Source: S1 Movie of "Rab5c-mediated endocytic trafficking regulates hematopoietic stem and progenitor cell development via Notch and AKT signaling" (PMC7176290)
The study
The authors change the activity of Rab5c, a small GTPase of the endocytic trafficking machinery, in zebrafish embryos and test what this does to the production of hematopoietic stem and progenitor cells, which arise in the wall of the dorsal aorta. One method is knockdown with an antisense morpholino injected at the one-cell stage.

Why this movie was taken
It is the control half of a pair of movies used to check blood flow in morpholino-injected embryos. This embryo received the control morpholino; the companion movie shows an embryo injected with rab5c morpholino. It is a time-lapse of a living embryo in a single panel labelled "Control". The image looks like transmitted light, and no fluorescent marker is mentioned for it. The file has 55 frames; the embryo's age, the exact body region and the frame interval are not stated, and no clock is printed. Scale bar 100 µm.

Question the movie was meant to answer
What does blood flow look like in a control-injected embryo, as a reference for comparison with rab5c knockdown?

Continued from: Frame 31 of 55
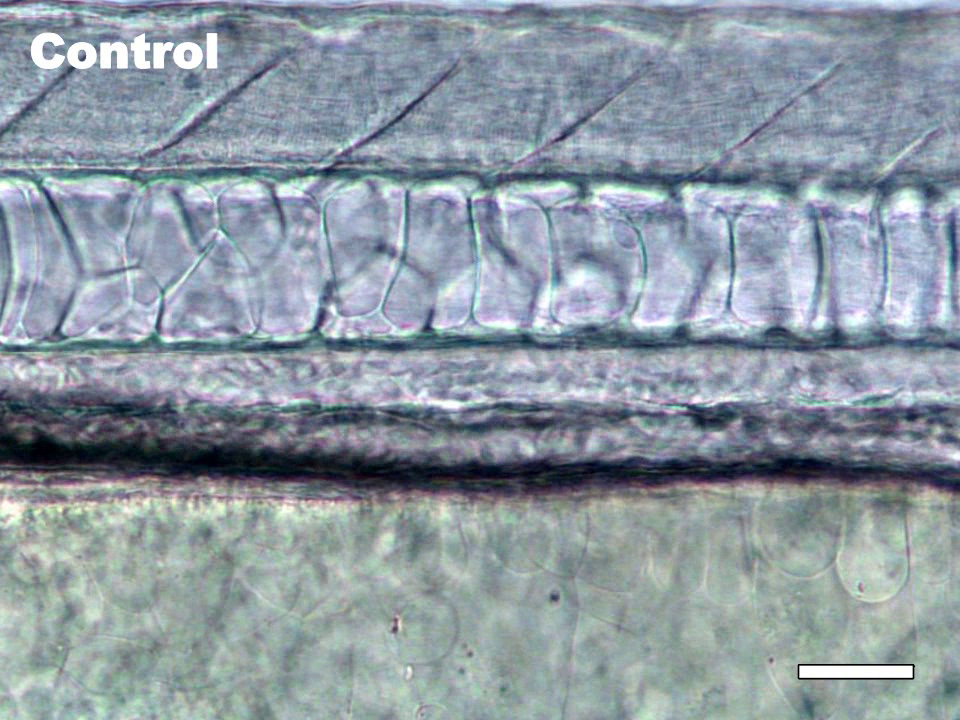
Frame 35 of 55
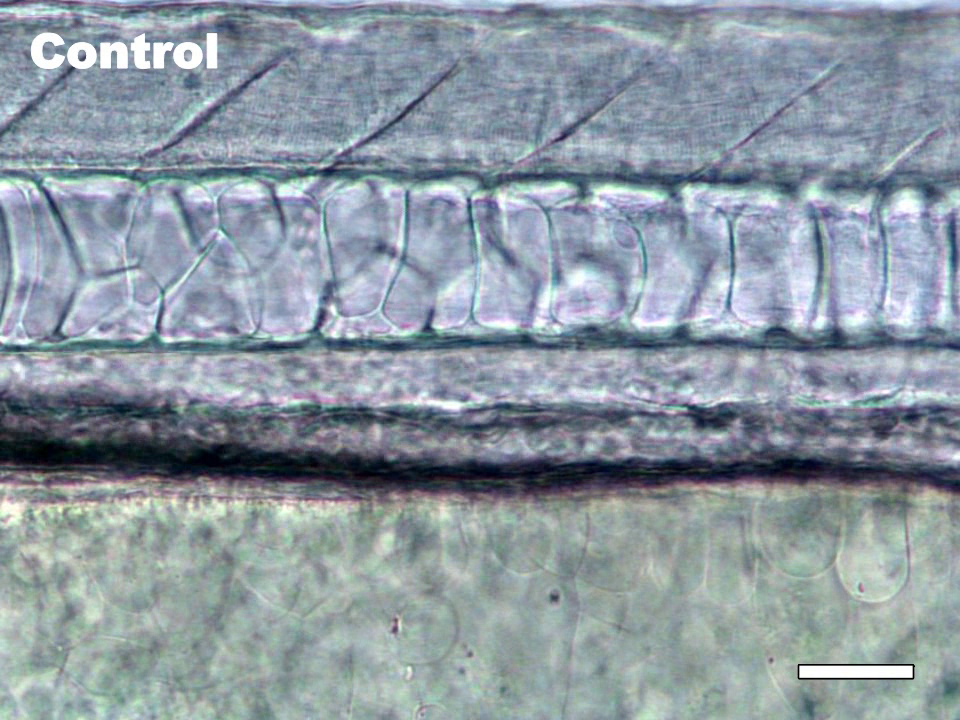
Another heartbeat has probably just pushed the aortic blood along after a clear slow phase. One early step is about 50 µm, longer than its neighbours and hard to place in the beat. The cells then drift only about 17 µm tailward near frame 33, where rounded outlines are crisp and can be followed for a cell length. By now they have dissolved into a smoother haze and can no longer be matched, while the notochord borders and flattened endothelial profiles stay sharp.

Surges have now begun around frames 7, 17, 26 and 35. That near-even spacing makes a regular heartbeat of about nine frames likely, although without a frame interval it gives no rate.

The dark near-wall profiles sharpen and fade with the stream but never leave their place, so passing blood probably overlies something stationary.

Venous blood is slow, about 20–30 µm per step headward, with no jump as the aorta surges.

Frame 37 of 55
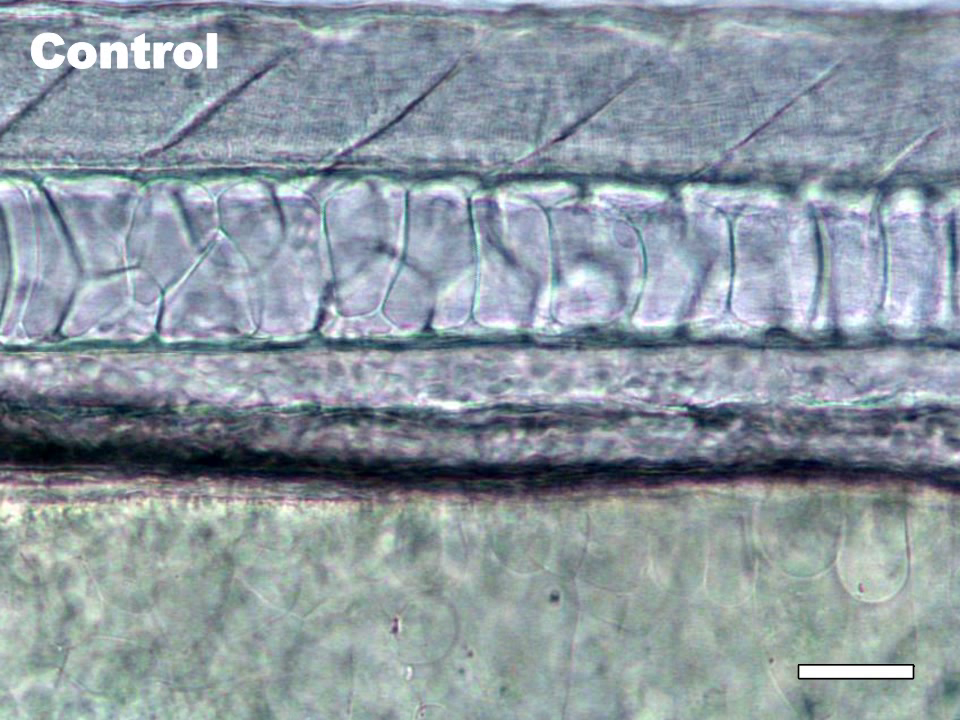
The aortic blood is still being driven fast by the latest heartbeat, although some of its cells are already visible. The first step cannot be matched, and in the second the pattern probably moves about 60 µm tailward, more than three times the pace of the slow phase. Dark, rounded and oval outlines return in parts of the lumen beside sharp notochord borders and flattened endothelial profiles. They are fewer and softer than in the slow phase, and their return does not mean the push has ended.

The returning cells lie at several heights in the lumen, not only beside the floor, as expected of blood filling the vessel. They do not identify the dark near-wall material, and no cell is seen leaving the endothelium.

Venous blood moves headward at about 30 and then nearly 40 µm per step. This small rise within a frame or two of the arterial surge again suggests a weak pulse in the vein, not flow in opposite phase.

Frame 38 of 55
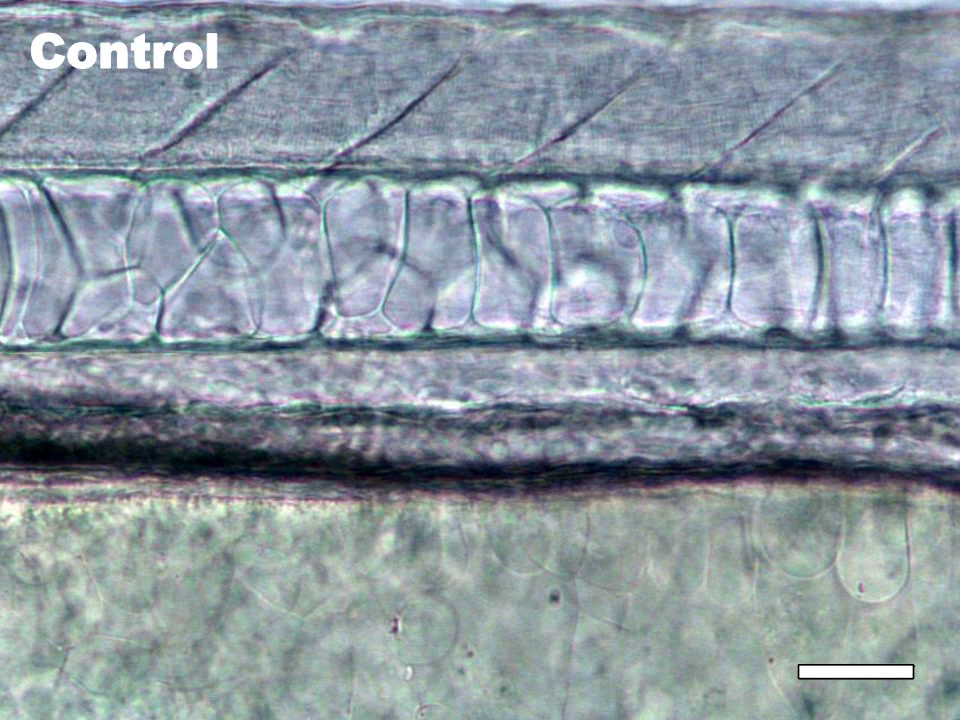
The aortic surge continues, and its cells are again lost in haze. The rounded outlines of the previous frame give way to soft mottling along much of the lumen, as smooth as at any earlier beat, while the notochord borders stay sharp. The pattern cannot be matched with confidence, as expected when cells travel many of their own lengths in one step. This is most simply the same push that began near frame 35, so that beat's fast phase has lasted about three frames.

The thin, tapered profile that angles slightly into the lumen from one stretch of aortic floor is unchanged; it has stood there since the first frame. At roughly 40 µm it is long for a single erythrocyte and is most likely a flattened endothelial edge. Emergence of a stem cell is far slower: in other work, bending from flat to cup shape alone averaged 6.5 hours (PMC6105311).

The vein's grain rearranges too, probably still moving headward, but this step is too weakly matched to give its speed.

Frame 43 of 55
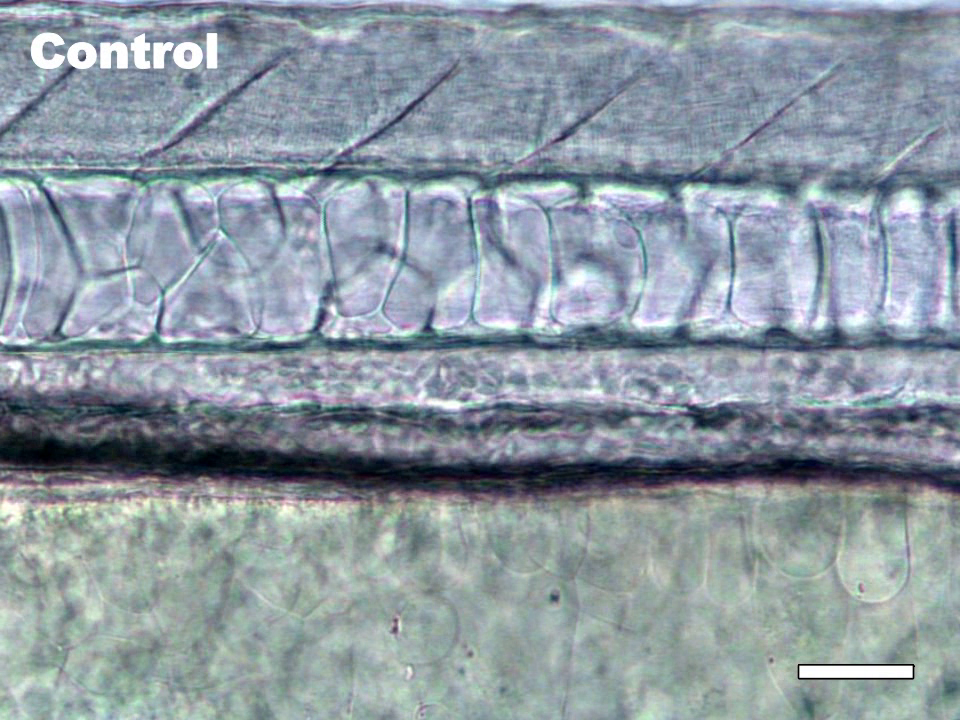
The aortic blood slows into the quiet part of the heartbeat. Once the surge's haze clears, its tailward steps shrink from about 40 to 30 to 20 µm. The lumen is softly mottled at first; then a few oval outlines appear near the floor, and over the last two frames crisp, rounded cells fill much of the vessel in loose clusters, while the notochord borders stay equally sharp. In each beat so far the slowest flow comes just before the next surge, as it should at the end of diastole.

The tapered profile angling from the aortic floor stays in place throughout, beside cells that sweep past it. It does not round up or lift as a budding cell would, which fits a flattened endothelial edge.

Venous blood returns headward at a nearly constant 25–32 µm per step while the artery slows twofold. By the end the vein is moving faster than the aorta, although far slower than the aorta at its peak.

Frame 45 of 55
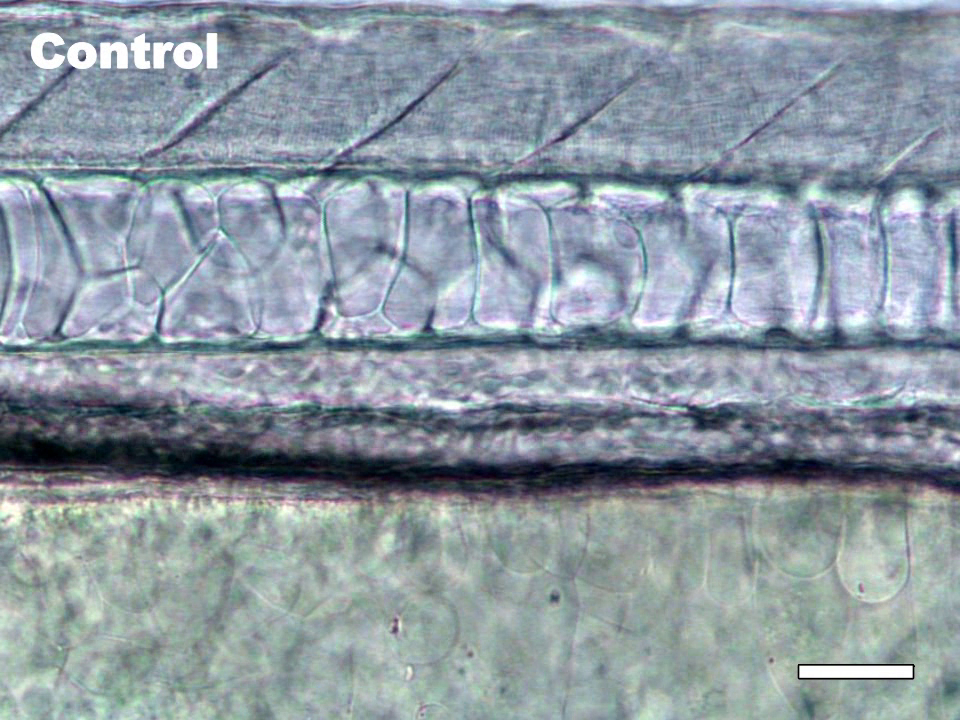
Another heartbeat has driven the aortic blood tailward, ending the slow phase. The first step cannot be matched, and the second measures nearly 70 µm, against about 20 µm just before. The crisp, clustered cells soften into a partial haze, and by now pale, overlapping oval and curved outlines are returning, while the notochord borders and aortic floor stay sharp. Surges near frames 7, 17, 26 and 35 predicted another about now, so this supports a beat of about nine frames. The smear is milder than before although the blood moves just as fast, so haze is only a rough sign of speed.

The dark, rounded cells that lay across the lumen are gone, swept tailward as passing erythrocytes should be, and the near-wall cluster also pales and rearranges. The tapered profile on the floor remains fixed beside them, again fitting a flattened endothelial edge.

Venous blood moves headward by about 27 µm in the last step and does not jump with the aorta.

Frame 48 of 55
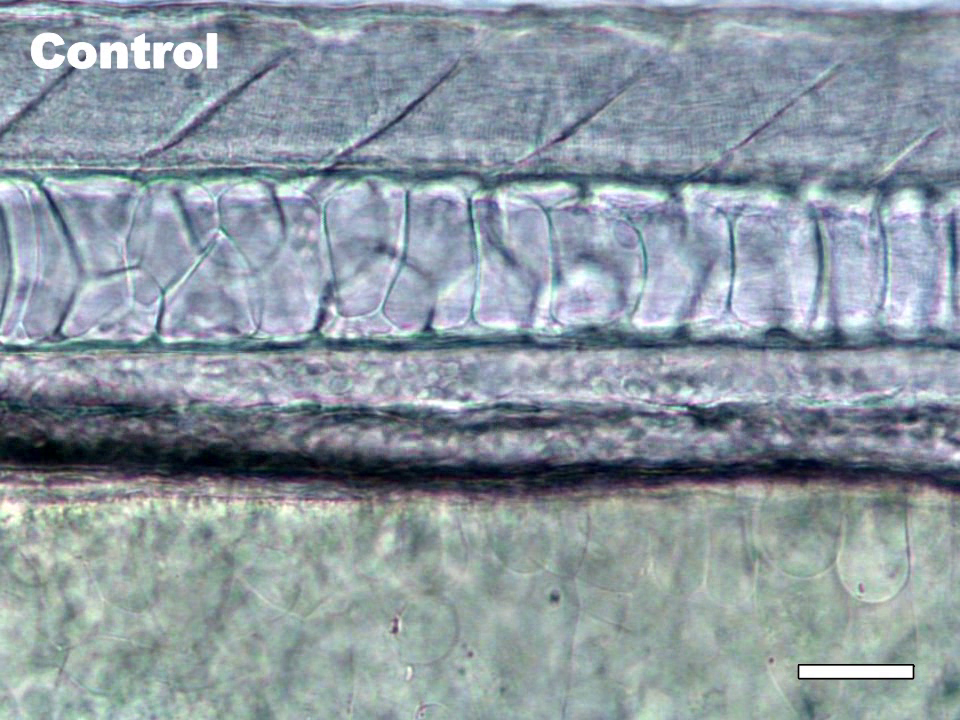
The aortic blood slows again after the heartbeat near frame 44. Its tailward steps fall from about 40 to 27 µm and stay near 20–30 µm, with no new surge. The pale, overlapping outlines give way to small rounded cells over two frames, and by now crisp ovals are scattered along the lumen, while the notochord borders and tapered endothelial edge hold still. A gradual decline after an abrupt rise has now followed several surges, the usual shape of an arterial pulse.

The near-wall cluster darkens, then resolves into distinct rounded profiles, including one clear ring that was not there before. Blood cells passing the floor explain these rearrangements, while the dark background that has kept its place since the start is probably stationary tissue or cells attached to the wall. Nothing shows an endothelial cell rounding up or leaving.

Venous blood moves headward at about 36 and then 27 µm per step, a small crest just after the arterial surge.

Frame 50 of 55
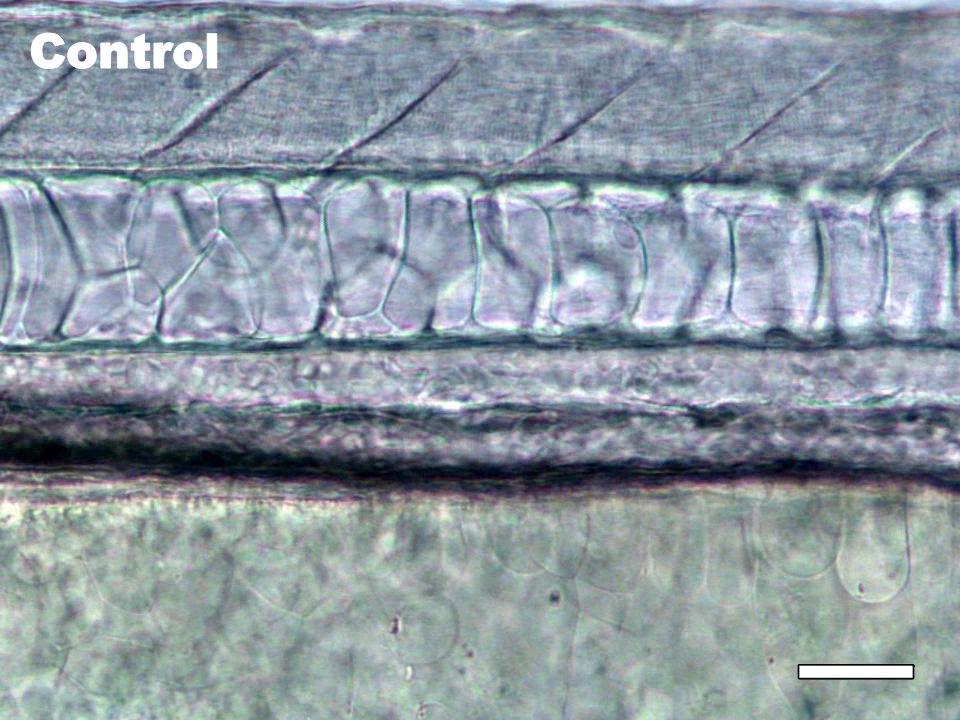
The aortic blood keeps moving tailward between heartbeats. It travels about 45 µm in the first step, somewhat faster than just before, and cannot be matched in the second. The crisp cells soften a little and then give way to thin, overlapping outlines, with a few pale ovals higher in the lumen rather than a smooth haze. With the last push near frame 44, a beat of about nine frames would put the next near frame 53, so this is more likely a minor fluctuation or uneven frame timing than a heartbeat.

The dark, rounded cells above the tapered endothelial edge largely clear away, while that edge stays put. Those cells were therefore most likely passing erythrocytes, not cells attached to or budding from the floor. Farther along the floor, dark granular material remains; its fixed background suggests a stationary component whose identity is still open.

Venous blood moves headward by about 25 µm in the first step, with no sign of a pulse.

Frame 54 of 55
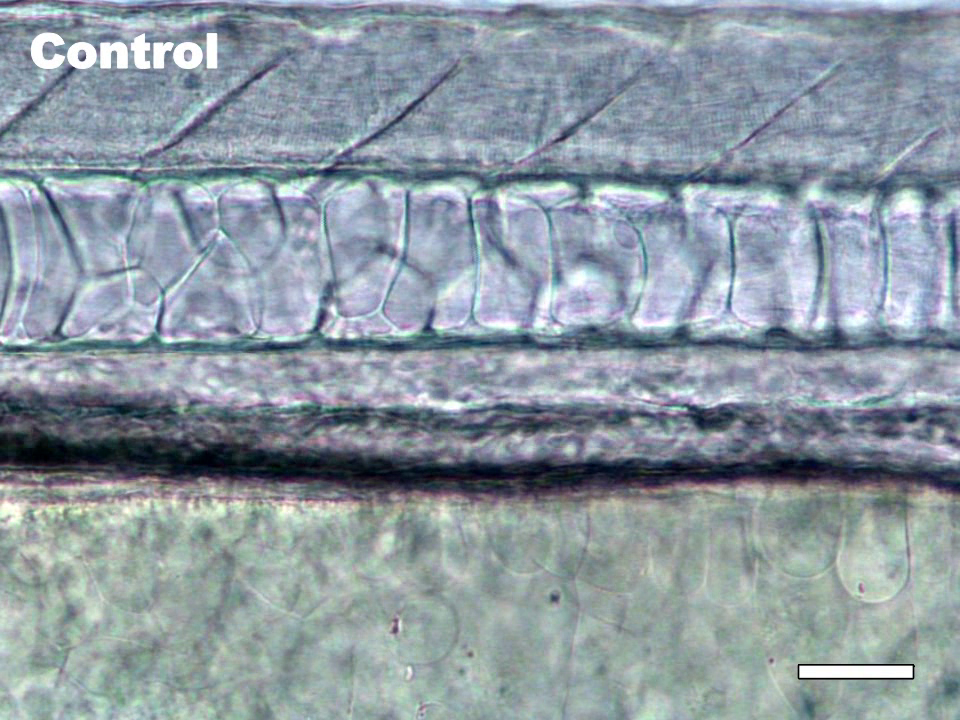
Another heartbeat drives the aortic blood forward, about when the earlier spacing predicted. Its cells first creep only about 12 µm tailward, the slowest clear step so far, and are crisp. They then move about 33 µm, and next nearly 90 µm, as the lumen turns hazy. The last step cannot be matched. The notochord borders and flattened endothelial profiles on the floor stay sharp. Surges have now begun around frames 7, 17, 26, 35, 43 and 51–52, so a regular beat of about nine frames is the best explanation, although without a frame interval it gives no rate.

The rings in the near-wall cluster vanish with the haze, but a dark smudge stays in place, as expected if passing blood overlies stationary tissue or wall-attached cells; no cell is seen emerging.

Venous blood moves headward at about 22–28 µm per step throughout. This control embryo therefore has strongly pulsatile outflow toward the tail and much steadier return toward the head, the reference for rab5c knockdown.

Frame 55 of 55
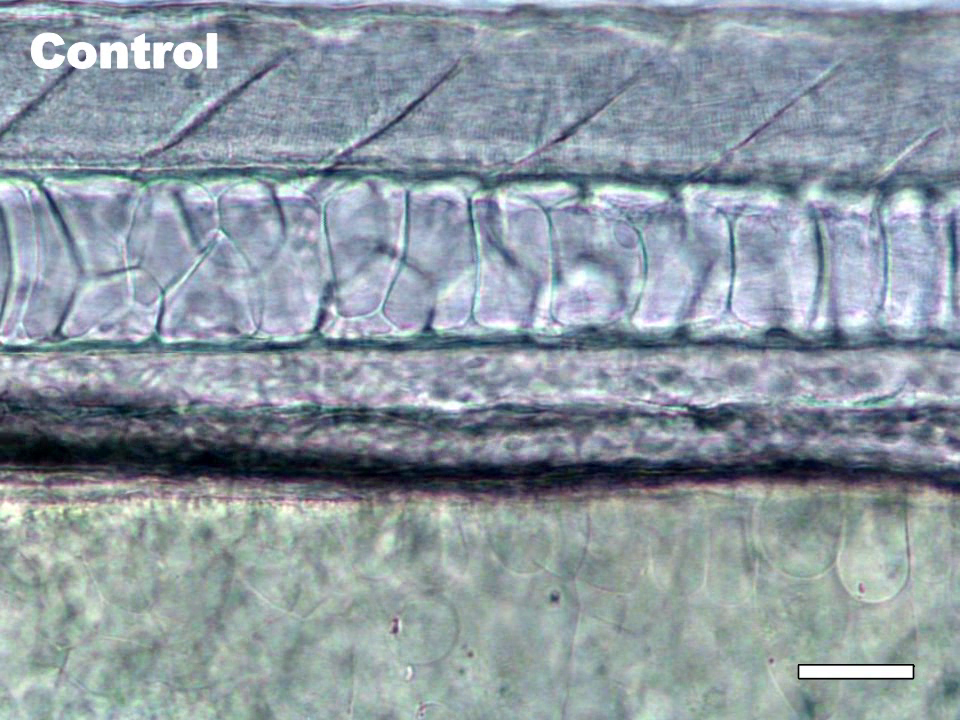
The aortic blood is still moving fast after the latest heartbeat, although its cells can be seen again. The pattern shifts about 67 µm tailward in this step, several times the slow-phase pace. Yet the haze of the last frame gives way to dark, rounded cells scattered through the lumen beside equally sharp notochord borders. Their clarity therefore does not show that the push has ended; depth of focus or video compression may decide how sharp fast cells look.

The new cells lie at several heights, as expected of circulating erythrocytes. The tapered endothelial edge keeps its place, and no cell is seen leaving the wall.

Venous blood moves headward by about 33 µm, slightly more than in the steps just before, which fits a small, late pulse in the vein. The movie ends with blood still flowing in opposite directions in the two vessels.

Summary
The heart drives blood through the trunk of this control embryo in pulses. Cells, most likely primitive erythrocytes, fill two open channels between notochord and yolk. In the upper they travel toward the tail and in the lower toward the head, as judged from the slant of the myosepta. Position and direction together identify dorsal aorta and posterior cardinal vein. Notochord borders, myosepta and vessel walls stay put, so the blood moves and not the embryo.

Aortic flow is strongly pulsatile. Cells creep about 12–27 µm per frame just before a surge, jump to roughly 60–100 µm per frame, then slow over several frames. Surges begin around frames 7, 17, 26, 35, 43 and 51–52, a beat of about nine frames. Venous blood returns at a much steadier 20–45 µm per frame.

Flattened endothelial profiles on the aortic floor stay in place, including a tapered edge present in every frame. This is the region where blood stem cells arise in other work, but no cell is seen emerging.

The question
The movie answers it qualitatively. Control blood flow is continuous: both vessels stay open and filled with cells, aortic blood surges tailward at each beat, venous blood returns headward, and no stall occurs. Clear slow phases followed by surges lie at frames 5–9, 15–18, 25–28, 42–45 and 50–53; frames 9–13, 27–31 and 39–43 show the slowing after a surge.

Speeds are known only per frame. The fastest steps, and a few where the pattern is renewed completely, could not be matched reliably. Without a frame interval there is no heart rate and no speed in µm/s; in other work mean aortic velocity at two days is about 390 µm/s (PMC9598615). The companion rab5c morpholino movie, matched in the same way, also shows predominantly opposite flow in the two vessels, so circulation is not abolished there. One embryo of each cannot exclude a difference in speed or rate.

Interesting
1. A dark pattern just above one stretch of aortic floor persists from the first frame to the last, while rounded profiles over it change. Part of it must be stationary, so slow blood alone cannot explain it. It may be tissue behind the vessel or wall-attached cells, perhaps a hematopoietic cluster. Low confidence in its identity. Confocal imaging of kdrl (endothelium), runx1 or cmyb (stem cells) and gata1 (erythrocyte) reporters would separate these.

2. Venous flow may carry a small, late pulse: it is often quickest, about 35–45 µm per frame, one to four frames after an aortic surge begins. Several venous steps are unclear and their best-fitting rhythm differs from the aorta's, so confidence is low. A damped arterial pulse or the filling rhythm of the heart could produce it. High-speed imaging of gata1-labelled cells with simultaneous heart recording would test it.

3. Notochord cells meet at Y-shaped junctions toward the head end of the field but form a single row of straight partitions toward the tail end. Cell size relative to notochord width may set this packing. Confident of the pattern, less of its cause, since a tilted focal plane could mimic it. Three-dimensional membrane imaging would test it. In other work, vacuole formation requires trafficking, so comparing rab5c morphants would be informative.

